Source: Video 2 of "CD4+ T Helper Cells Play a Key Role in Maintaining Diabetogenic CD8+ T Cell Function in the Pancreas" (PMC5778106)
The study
The authors use intravital two-photon microscopy of the surgically exposed pancreas of living, anaesthetised mice to ask how islet-specific CD4+ and CD8+ T cells behave there during disease onset. InsHA-mCherry mice express influenza haemagglutinin (HA) in beta cells. They were sublethally irradiated and given HA-specific Clone 4-GFP CD8+ and HNT-CFP CD4+ T cells.

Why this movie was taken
It is part of the basic description of T cell behaviour around beta cells, at day 8 after transfer, without antibody treatment. Green: GFP, CD8+ T cells; blue: CFP, CD4+ T cells; red: mCherry, beta cells. The whitish signal is not explained. Single panel, 300 × 300 µm, a 204 µm z-projection; stacks in the study were taken every 30 s to 1 min, total elapsed time 18.75 min, played at 7 frames/s. No clock or scale bar is visible. Three white circles drawn by the authors mark places to watch; the legend mentions only the bottom and middle ones.

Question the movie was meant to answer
How do the transferred T cells move and position themselves relative to beta cells, particularly inside the circles, over the recording?

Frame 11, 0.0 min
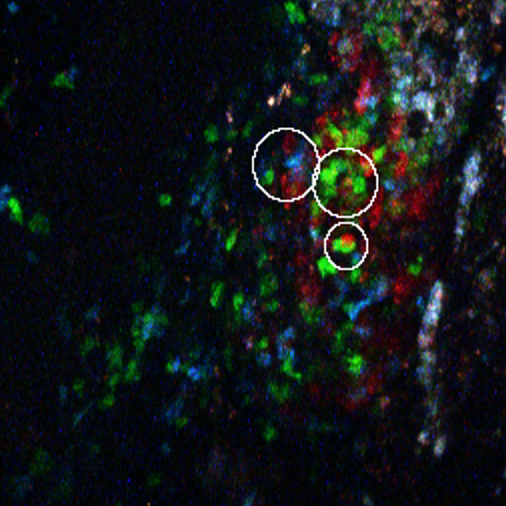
This is an islet under autoimmune attack, eight days after HA-specific T cells were transferred. Its beta cells make HA along with mCherry, so both T cell populations can find their antigen here, but by different routes. Clone 4 CD8+ T cells can read HA peptide on MHC class I directly on beta cells and kill by contact. HNT CD4+ T cells need MHC class II, usually supplied by antigen-presenting cells that have taken up beta-cell material, and they support the attack with cytokines. The recording asks whether these cells patrol, stop or cluster around their targets.

Infiltration is already well established. The mCherry-positive beta cells form a patchy, broken territory, which could reflect damage, although uneven depth and labelling would look similar. CD8+ cells crowd most densely within it: several ring a weak mCherry signal in the middle circle, and one or two press against a bright beta cell or fragment in the bottom circle. CD4+ cells are more interspersed, some elongated as migrating cells are, and both types extend well beyond the beta cells into surrounding tissue. The unexplained whitish signal is probably autofluorescence or matrix. Because 204 µm of depth is collapsed, apparent contacts remain provisional; lasting or coordinated movement would strengthen them.

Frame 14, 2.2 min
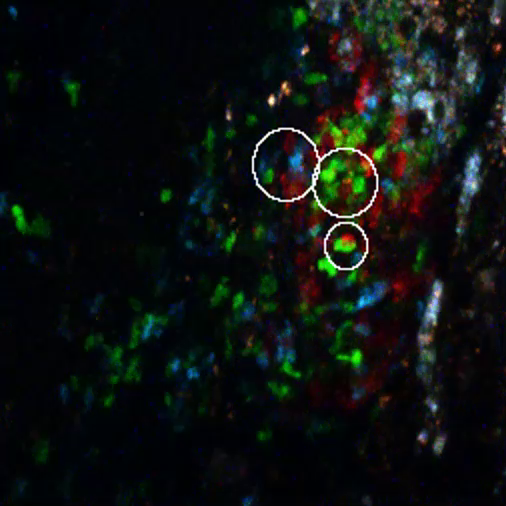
The T cells are sorting into two behaviours: those packed against beta cells hold their ground, while several outside the circles crawl or reshape. In the bottom circle the CD8+ cell stays pressed to the same mCherry-bright body throughout, and in the middle circle the CD8+ ring changes little. Contacts held for two minutes fit T cell receptor "stop" signals that stabilise a synapse, though crowding could also hold cells in place. The mCherry bodies do not visibly shrink, so nothing here shows killing. In the third circle, CD4+ and CD8+ cells also stay near beta cells.

Below the circles, a stretched CD4+ cell shortens and shifts a few micrometres, probably drawing in its rear, while a nearby rounded CD8+ cell puts out a thin process by the end, probably actin-driven probing. A CD8+ cell far from the islet also reshapes and advances several micrometres. The surrounding tissue stays fixed, so this is real motility rather than drift.

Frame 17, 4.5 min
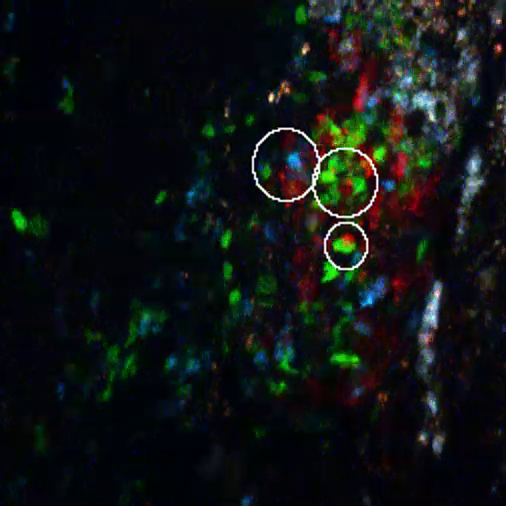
The split between held and exploring T cells persists, so the contacts in the circles now look more like stable arrest than brief scanning. In the bottom circle the CD8+ cell is still flattened against the same mCherry-positive body after 4.5 minutes, with a small CD4+ signal beside it. CD8+ cells still surround the mCherry signal in the middle circle, and a CD4+ cell keeps its place in the third. Sustained antigen recognition could explain this, but so could crowding or adhesion, and the targets show no clear loss.

Below them, the CD8+ cell that extended a process now pushes its contents into it. The tip swells, the cell becomes dumbbell-shaped, then evens out into a bar, probably through actin-driven protrusion and myosin-driven squeezing; its rear has barely moved. The nearby CD4+ cell bunches up without leaving. A CD8+ cell just outside the bottom circle grows a pointed edge and slips 3 to 4 µm, unlike its circled neighbour, so it is only loosely held and may be probing before it moves.

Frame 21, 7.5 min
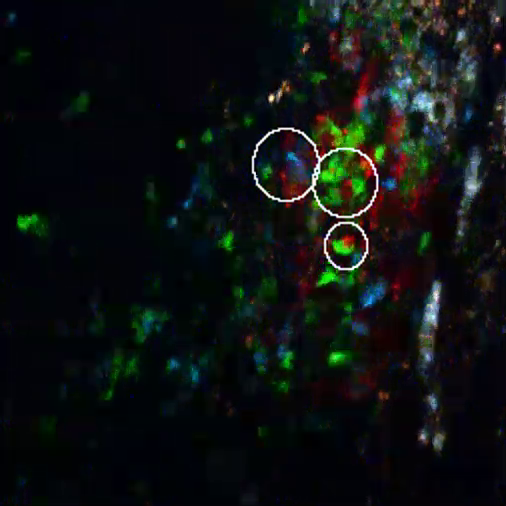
CD8+ T cells can migrate readily beside the islet, yet stillness is not confined to cells touching beta cells. In a loose file of CD8+ cells roughly 20 to 40 µm outside the nearest mCherry signal, one crawls about 10 µm in a minute and a half and meets the cell ahead, but its signal is gone by 7.5 minutes, so the meeting is brief. The cell it met, and another CD8+ cell in the file, have kept their places since the start. Unlabelled antigen-presenting cells, matrix adhesion or confinement could hold them, and the same forces might act inside the circles. A CD8+ cell far outside advances roughly 8 µm toward the islet side, too little to establish directed recruitment.

In the bottom circle, the CD8+ cell remains pressed to its mCherry-positive target and now curves slightly around it, as a spreading contact might. The middle ring persists. In the third circle, the CD4+ cell slims from a compact body to a streak without leaving, so it is anchored but still remodelling its cytoskeleton.

The bar-shaped CD8+ cell below draws in its rear by about 8 µm while its front holds. Its body now sits some 11 µm from where it began, so the extension was the first half of a migratory step. No target is visibly lost.

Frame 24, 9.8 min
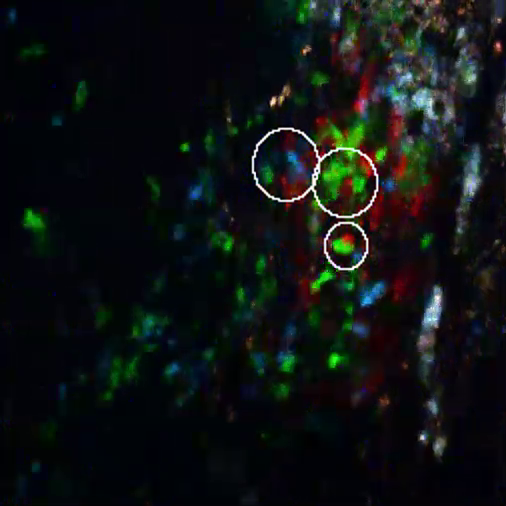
A CD8+ cell just outside the bottom circle turns from probing to redistributing its body, so it is loosening its hold while its circled neighbour does not. Its pointed edge lengthens away from the circled contact, then the tip swells as the cell becomes a narrow-waisted bar reaching about 5 µm toward a neighbouring mCherry-positive patch. Actin probably drives the protrusion and myosin the squeezing. The rear trails by only a few micrometres, so this could be a search for another target or the start of a step like the one just made by the bar-shaped cell below, which now rests where it arrived.

The circled contacts hold. In the bottom circle the CD8+ cell stays against its target but is now more compact, so the earlier curving was not a progressively spreading contact. The middle CD8+ cluster shifts at its lower edge while its mCherry core remains. The CD4+ cell in the third circle fills out along its long axis without leaving.

Far from the islet, CD8+ cells elongate or shift several micrometres, in differing directions, which argues against uniform recruitment.

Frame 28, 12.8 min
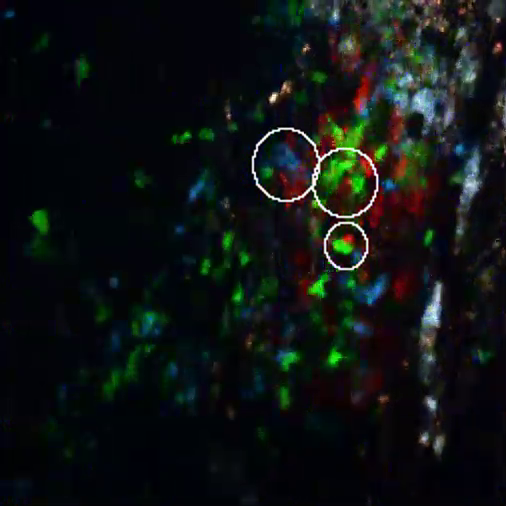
The CD8+ population still combines long-held contacts with exploration, and the exploring cells do not converge on these beta cells. Two CD8+ cells far out in the surrounding tissue travel roughly 9 and 17 µm, the faster at about 5.5 µm/min and roughly parallel to the islet's edge from some 100 µm away; another closer in rounds up after moving about 10 µm away. This fits local search or tissue-guided crawling better than a strong common attractant; in another diabetes model, CD8+ cells crossed the pancreas in a random walk (PMC4983548). A companion recording of this tissue also shows a second islet beyond the field on the far side of these cells, so leaving this islet is not the same as leaving beta cells.

In the bottom circle the CD8+ cell stays against its mCherry-positive target, now through 12.8 minutes without obvious target loss. The middle cluster persists but rearranges, its CD8+ signal thinning at the lower left. The third circle's CD4+ signal turns broad and dim at the end, perhaps because the cell flattens or changes depth.

The CD8+ cell just outside the bottom circle gathers its body beside the mCherry patch as its opposite end draws in, so that extension now looks like a short step. The CD4+ cell nearby bends into a crescent without leaving.

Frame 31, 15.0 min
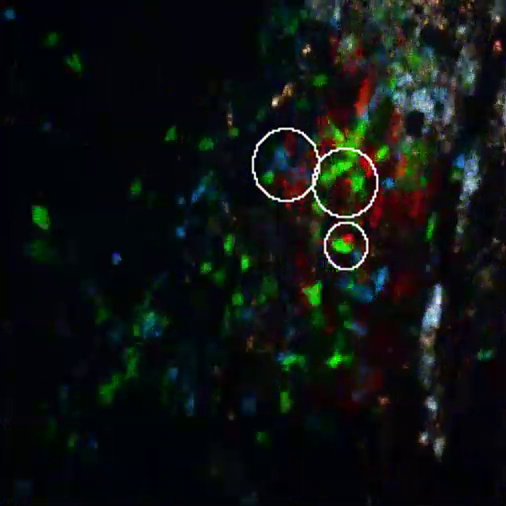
The T cells stay in the islet while remodelling within it, so the enduring contacts are active rather than inert. In the bottom circle the CD8+ cell remains flattened against its mCherry-positive target, now through 15 minutes without visible target loss. The middle CD8+ cluster looks more like an open arc beside the mCherry core than a ring, so it may hold several independently arrested cells. In the third circle the CD4+ signal becomes compact again a few micrometres away, so its broad, dim phase was not departure.

Below the circles, the CD4+ crescent parts into two bodies. By 15 minutes the CFP between them falls almost to background and one is nearly twice as bright as the other, so the crescent was probably two overlapping CD4+ cells; a single cell with a very thin waist is less likely.

The CD8+ cell that left the edge of the bottom circle compacts into a wedge about 5 µm farther along, supporting a short step. A CD4+ cell crawls about 7 µm along the whitish structure at the islet edge, perhaps using it as a path. Distant CD8+ cells move about 6 µm in opposing directions, again without convergence on the islet.

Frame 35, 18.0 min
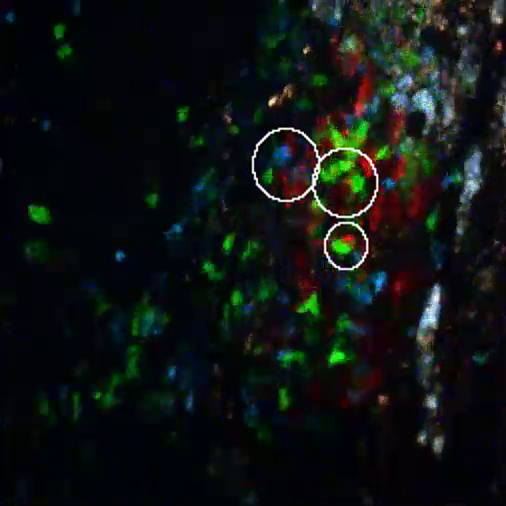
The T cell population ends much as it began, with durable contacts among beta cells and searching cells around them. In the bottom circle, the CD8+ cell has held its mCherry-positive target for 18 minutes. The middle CD8+ arc keeps its form, and the third circle's CD4+ cell stays compact and nearby. Such persistence suits antigen-driven arrest better than brief scanning. However, two CD8+ cells roughly 20 to 40 µm outside the mCherry signal have stayed as long, so persistence alone does not show that beta-cell antigen is holding a cell. With no visible target loss, killing is neither shown nor ruled out.

Just outside, the wedge-shaped CD8+ cell advances about 7 µm, then spreads a broad front farther from the circles, confirming real migration. The two CD4+ bodies below stay side by side with a dark gap between them throughout, which favours two cells. A CD4+ cell beside the whitish structure moves about 12 µm, slipping past a CD8+ cell and off toward the islet, so that structure is not an obligatory track.

Distant CD8+ cells travel up to about 13 µm; one heads isletward while others do not, consistent with local search.

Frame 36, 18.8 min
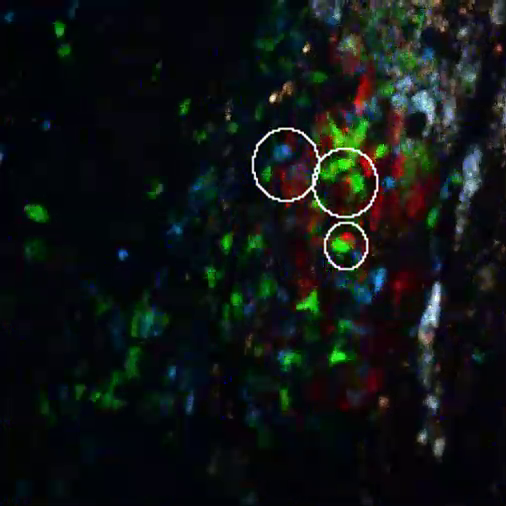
The CD8+ and CD4+ cells keep the same arrangement over this last 45 seconds, so the recording closes on lasting association rather than release. In the bottom circle the CD8+ cell still presses against its mCherry-positive target after almost 19 minutes. The middle CD8+ arc and the third circle's CD4+ and CD8+ cells also stay beside beta cells, and a CD4+ cell among the mCherry bodies beside the middle circle has kept within about 2 µm since the start. Antigen-driven arrest is a likely reading for the CD8+ cells on targets, but CD8+ cells standing just as still outside the mCherry signal keep other restraints in play. The CD4+ cells may instead be held by antigen-presenting cells, which are unlabelled here.

The wedge-shaped CD8+ cell outside the circles pauses with its front spread, so its migration is intermittent. The two CD4+ bodies below remain adjacent and separate. Farther out, one CD8+ cell shifts about 4 µm while others mostly reshape, so motility continues away from the beta cells.

No target visibly disappears, but killing may need longer than this recording: in a mouse liver tumour model, calcium influx triggered by cytotoxic T cells preceded caspase-3 activity by around 40 min (PMC7681101).

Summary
In this model, Clone 4 CD8+ T cells can recognise HA directly on beta cells, whereas HNT CD4+ T cells probably depend on antigen-presenting cells, which are unlabelled here. At 0.0 min both populations already infiltrate the islet, with CD8+ cells densest among the beta cells. One CD8+ cell stays pressed to an mCherry-positive target from 0.0 to 18.8 min, moving less than about 1 µm. A CD8+ ring around another beta-cell signal thins on one side after about 8 min and is an arc by 15.0 min, but most of its signal stays. A CD4+ cell nearby reshapes and shifts by several micrometres without leaving. Outside these sites, one CD8+ cell makes an 11 µm step by 7.5 min and then stops. Another, beside the bottom circle, slips a few micrometres by 4.5 min, then extends, draws in its rear and ends about 23 µm away. Cells farther out move in differing directions, yet two CD8+ cells roughly 20 to 40 µm outside the mCherry signal hold their places throughout. Antigen-driven arrest beside local search is a likely explanation, but stillness also occurs away from visible beta cells, so adhesion, crowding or unseen antigen-presenting cells may contribute. No target is visibly lost.

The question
The movie answers this partly. It clearly shows lasting association within the circles: the bottom CD8+ cell keeps its target in every frame from 0.0 to 18.8 min, and that target dims no more than beta-cell signal elsewhere. The middle circle's CD8+ group surrounds its beta-cell signal at 0.0 and 4.5 min, then persists as an arc at 15.0 and 18.8 min. In the third circle, CD4+ and CD8+ cells remain close to beta cells, with modest CD4+ movement between 9.8 and 18.8 min. A further CD4+ cell among the beta cells beside the middle circle stays within about 2 µm all through. T cells outside mix pausing, reshaping and migration without general convergence on this islet; a companion recording of the same tissue shows another islet beyond the distant cells, so they search between two islets. The 204 µm projection cannot prove membrane contact, and the movie does not establish antigen dependence or killing.

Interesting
1. The CD8+ cell beside the bottom circle leaves while its circled neighbour stays, and two CD8+ cells well outside the mCherry signal stay too. Holding still may therefore depend on each cell's own contact, with beta cells only one possible anchor. I am fairly sure of the movements, unsure of the cause. Calcium reporters, labelled antigen-presenting cells and MHC class I blockade would test it.

2. CD8+ signal grows among the beta cells on the far side of the middle circle, mostly within the first 5 min, and remains. This could be local accumulation, or cells changing depth or brightness. The rise is about a fifth and my confidence is low. Three-dimensional tracking, with and without chemokine-receptor blockade, would separate these.

3. What appears to be one CD8+ cell creeps about 30 µm along the islet edge, between beta cells and the whitish structure. It moves in two bouts, before about 6 min and after about 13 min, and almost stops between them. It may follow matrix or a vessel border. I am moderately sure of its path but not its guide. Second-harmonic collagen imaging, vessel dye and integrin blockade could identify it.

